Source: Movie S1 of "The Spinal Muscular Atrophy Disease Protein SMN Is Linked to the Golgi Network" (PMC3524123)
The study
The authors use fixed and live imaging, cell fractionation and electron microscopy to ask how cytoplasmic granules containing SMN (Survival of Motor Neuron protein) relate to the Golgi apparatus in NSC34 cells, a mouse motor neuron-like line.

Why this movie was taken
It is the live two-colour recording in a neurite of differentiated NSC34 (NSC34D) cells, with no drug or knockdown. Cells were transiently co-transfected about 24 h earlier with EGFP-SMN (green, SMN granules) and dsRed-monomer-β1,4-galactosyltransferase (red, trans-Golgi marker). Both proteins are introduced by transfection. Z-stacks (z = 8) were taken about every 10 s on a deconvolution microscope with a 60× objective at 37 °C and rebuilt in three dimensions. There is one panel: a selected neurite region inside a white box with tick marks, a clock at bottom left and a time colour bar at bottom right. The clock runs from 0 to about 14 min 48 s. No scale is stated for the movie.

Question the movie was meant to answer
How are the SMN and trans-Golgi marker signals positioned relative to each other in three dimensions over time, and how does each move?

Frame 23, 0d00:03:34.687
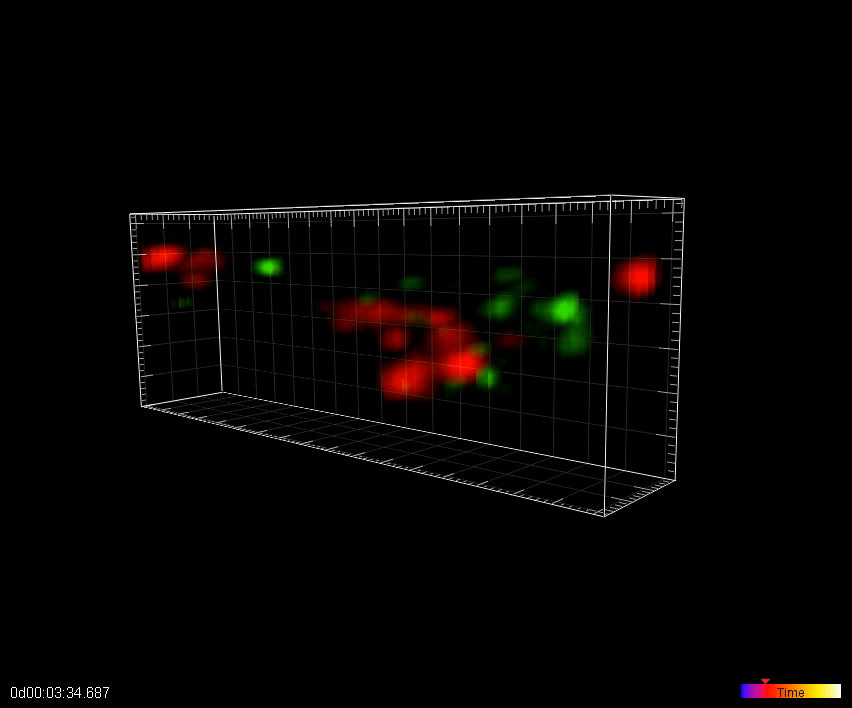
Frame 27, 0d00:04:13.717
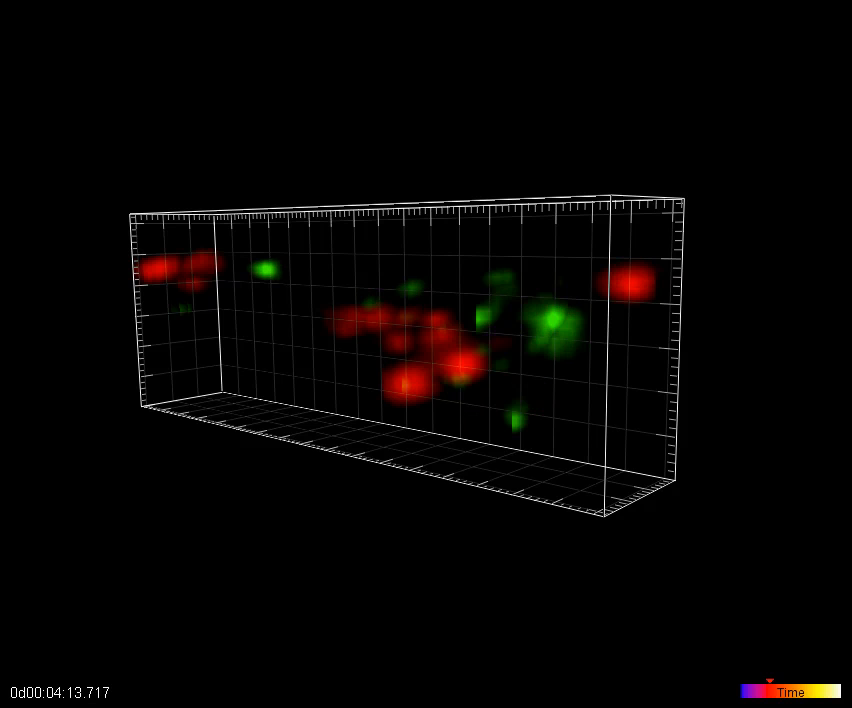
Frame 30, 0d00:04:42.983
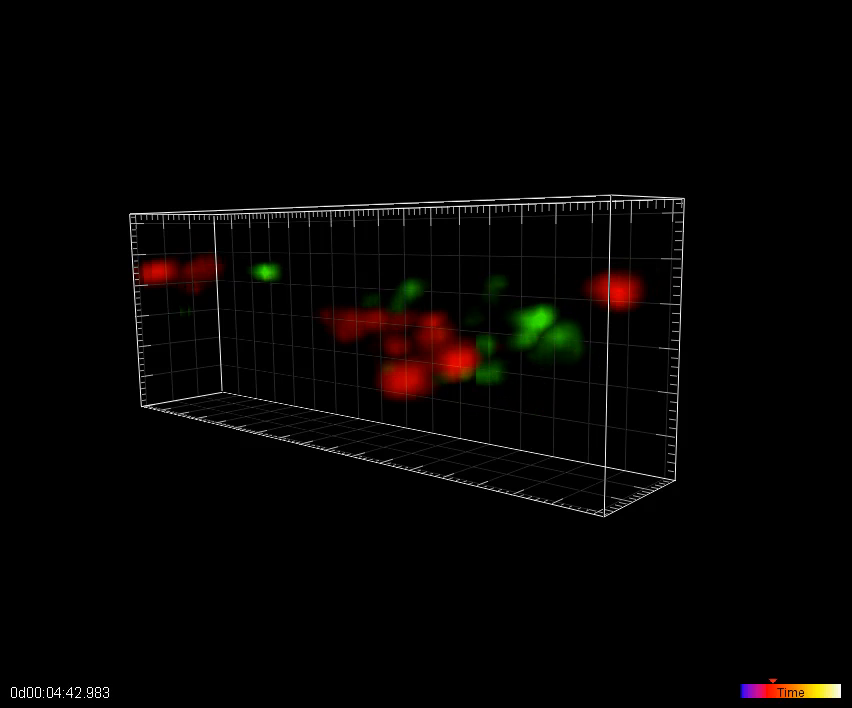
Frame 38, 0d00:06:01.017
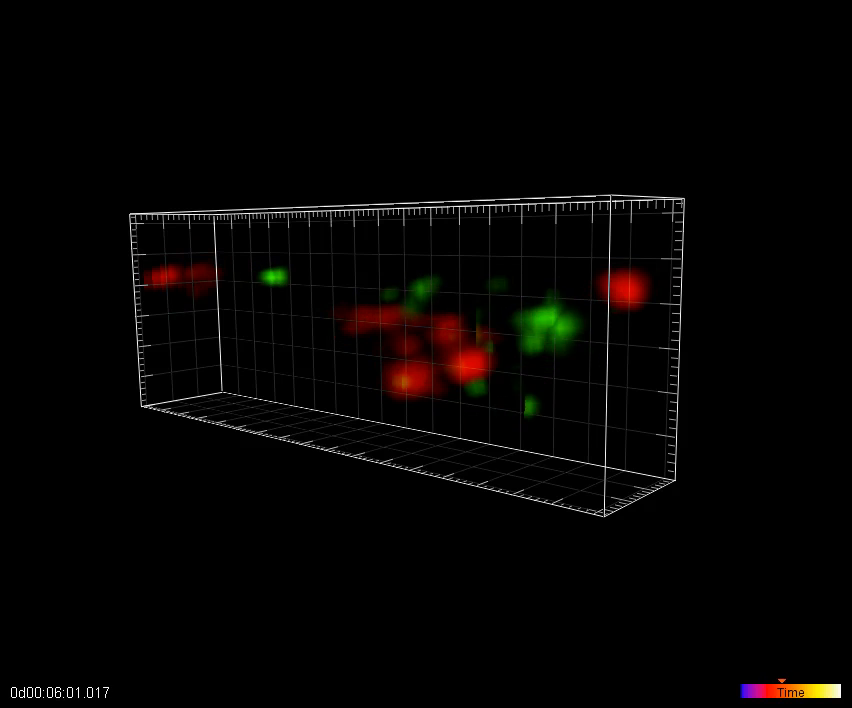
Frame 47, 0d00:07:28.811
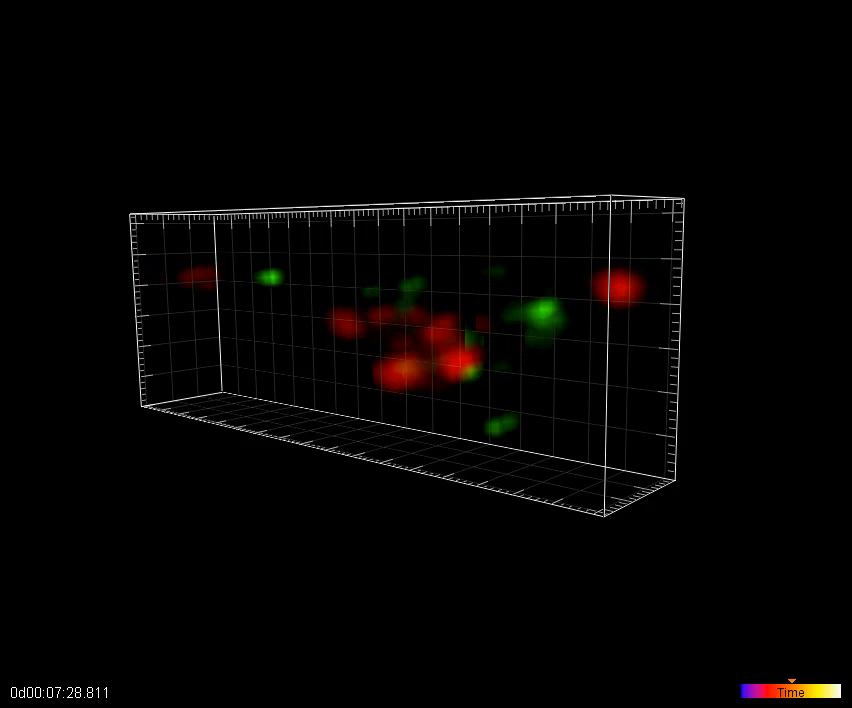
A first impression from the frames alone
An SMN granule repeatedly leaves one side of a Golgi body and comes back to it, then finally goes to the free SMN cluster. Seen: a compact SMN signal abuts the body (frame 23), lies well below it (24-29), is back at the body (30-34), lies out again (37-53), returns (55), is out (58-68), is close again (71), and then goes to the large free cluster (76-79). Each excursion enters the same restricted area and each return is to the same part of the body. Inference: a home site with a short track, a flexible tether or a confined pocket would produce repeated return. Free diffusion would be expected to scatter the exit directions. The background predicts association or separation, not repeated release and return before a change of partner. Identity across the 10 s gaps is not certain.

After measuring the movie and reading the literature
Wandering SMN granule shows no clear homing
One small spot of the SMN protein wanders for about nine minutes beside a Golgi fragment, appears in this one view to come back to it twice and then meets another SMN cluster, but random movement inside a small space gives that many returns about half the time.

What could not be tested comes first. This is one granule in one movie, seen from one oblique angle every 10 s. True contact in 3D, a track, a tether and continuous identity are all untested, and Movie S2 cannot help.

What is seen: one compact SMN granule can be followed for about nine minutes, frames 23 to 78, beside and below a trans-Golgi body. It moves about 0.47 box tick per frame, while the Golgi body and a distant SMN granule move less than 0.1, so it is not drift or noise. It starts near the body, goes out, overlaps it at frames 33-35, goes out for three minutes, comes back at 55, wanders out again and finally meets the free SMN cluster.

The details weaken the story. There are two returns, not three; at frame 71 the granule is still well off the body. A second, dimmer SMN spot stays on the underside of the body while the mobile one is away, so 'back at the body' partly means merging with a resident. Excursions span nearly 70 degrees.

Does it home? Unbounded diffusion would usually have spread further (P = 0.008), so the granule is confined. A random walk in a box of the occupied size, with no attraction, gives two or more returns in about half of runs and expects slightly more time near the body than was seen (17% against 12%). Counting returns has little power. Time near the body is more telling: a moderate or strong pull would have kept the granule close far more than observed, but a weak pull is only marginally disfavoured (5.6% of runs) and stays open. The non-significant inward steps at larger distances, and a slow inward run, fit either view.

Contact is uncertain. Depth shifts apparent position by over two ticks. In Figure 1F, frame 36 shows the granule beside the body in side view, but off to one side in frontal view; no second view exists for frames 33-35 or 55. Some frames show cut granule edges that may be rendering or the stack limit.

The paper shows this granule in Figure 1F without discussing it, reports dynamic colocalisation, and shows joining and splitting of SMN granules. Localised oscillation of SMN granules is noted in a paper I opened. The event is best read as an ordinary confined SMN granule near a Golgi outpost.

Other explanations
1. Home site on the Golgi lobe with a tether or short track (about 12%). For: confinement, two returns, overlap in 33-35, non-significant inward steps. Against: no excess time near the lobe; moderate or strong pulls fail in simulation; centre of motion off the lobe. A weak tether, or one anchored away from the lobe, remains possible.

2. Several granules mistaken for one (about 10%). For: 10 s gaps, steps up to 1.3 ticks (73 to 74), possible identity swap with the resident spot at 55, where brightness does not separate them (89-171 against 95-98 before; 143 against 112 after). Against: around 33-35 the mobile granule is clearly brighter (271 against 133 before; 286 against 84 after), and it is almost always the only compact granule in the pocket.

3. Projection overlap rather than contact (compatible with any of the others; about 50% for at least one approach). For: depth ambiguity; at frame 36 the granule adjoins the lobe in the side view but lies to one side of it in the frontal view. Against: this is one frame at the end of an approach; no second view exists for 33-35 or 55.

4. Motor-driven shuttling (about 8%). For: slow inward run 44-55. Against: no step persistence, though 10 s sampling would miss fast runs.

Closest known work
Nearest opened: PMC8385639. It states that earlier studies (Fallini 2010, 2011, 2014) saw a proportion of SMN granules oscillating within a localized region, and itself finds diffusion and no active transport of Smn in zebrafish axons. Same: local, non-directed SMN motion. Differs: axons, no Golgi marker. Left as new: only that one such granule lies beside a Golgi outpost and projects onto it twice.

PMC3524123 (source, opened): dynamic SMN-Golgi colocalisation; granule fusion and fission.

PMC2867961 (opened): fast directed Smn granules at about 2.3 um/s both ways; no Golgi, no returns.

PMC10526803 (not opened): mRNA confinement at RNP granule boundaries; general analogue only. The SMN-COPI paper (ref 22) was not found in the open set. The Fallini 2011 and 2014 papers were not found either. Searches on granules and Golgi outposts found no matching report.

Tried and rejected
- Drift: rejected; granule steps are 6 to 12 times those of the lobe and reference objects.
- Unbounded free diffusion: rejected (P = 0.008).
- Excess returns or time near the lobe: none against boxes without attraction. The return count proved to have little power (at most 0.22); time near the lobe detects moderate and strong pulls only.
- Hard granule edges as a plain compression effect: withdrawn. They recur at fixed columns, but stack-edge clipping remains possible.
- 3D track: not possible from one view; published extra views cover only frames 36-43.
- First crops cut off the granule and were redone.
- Movie S2 as a control: unsuitable.

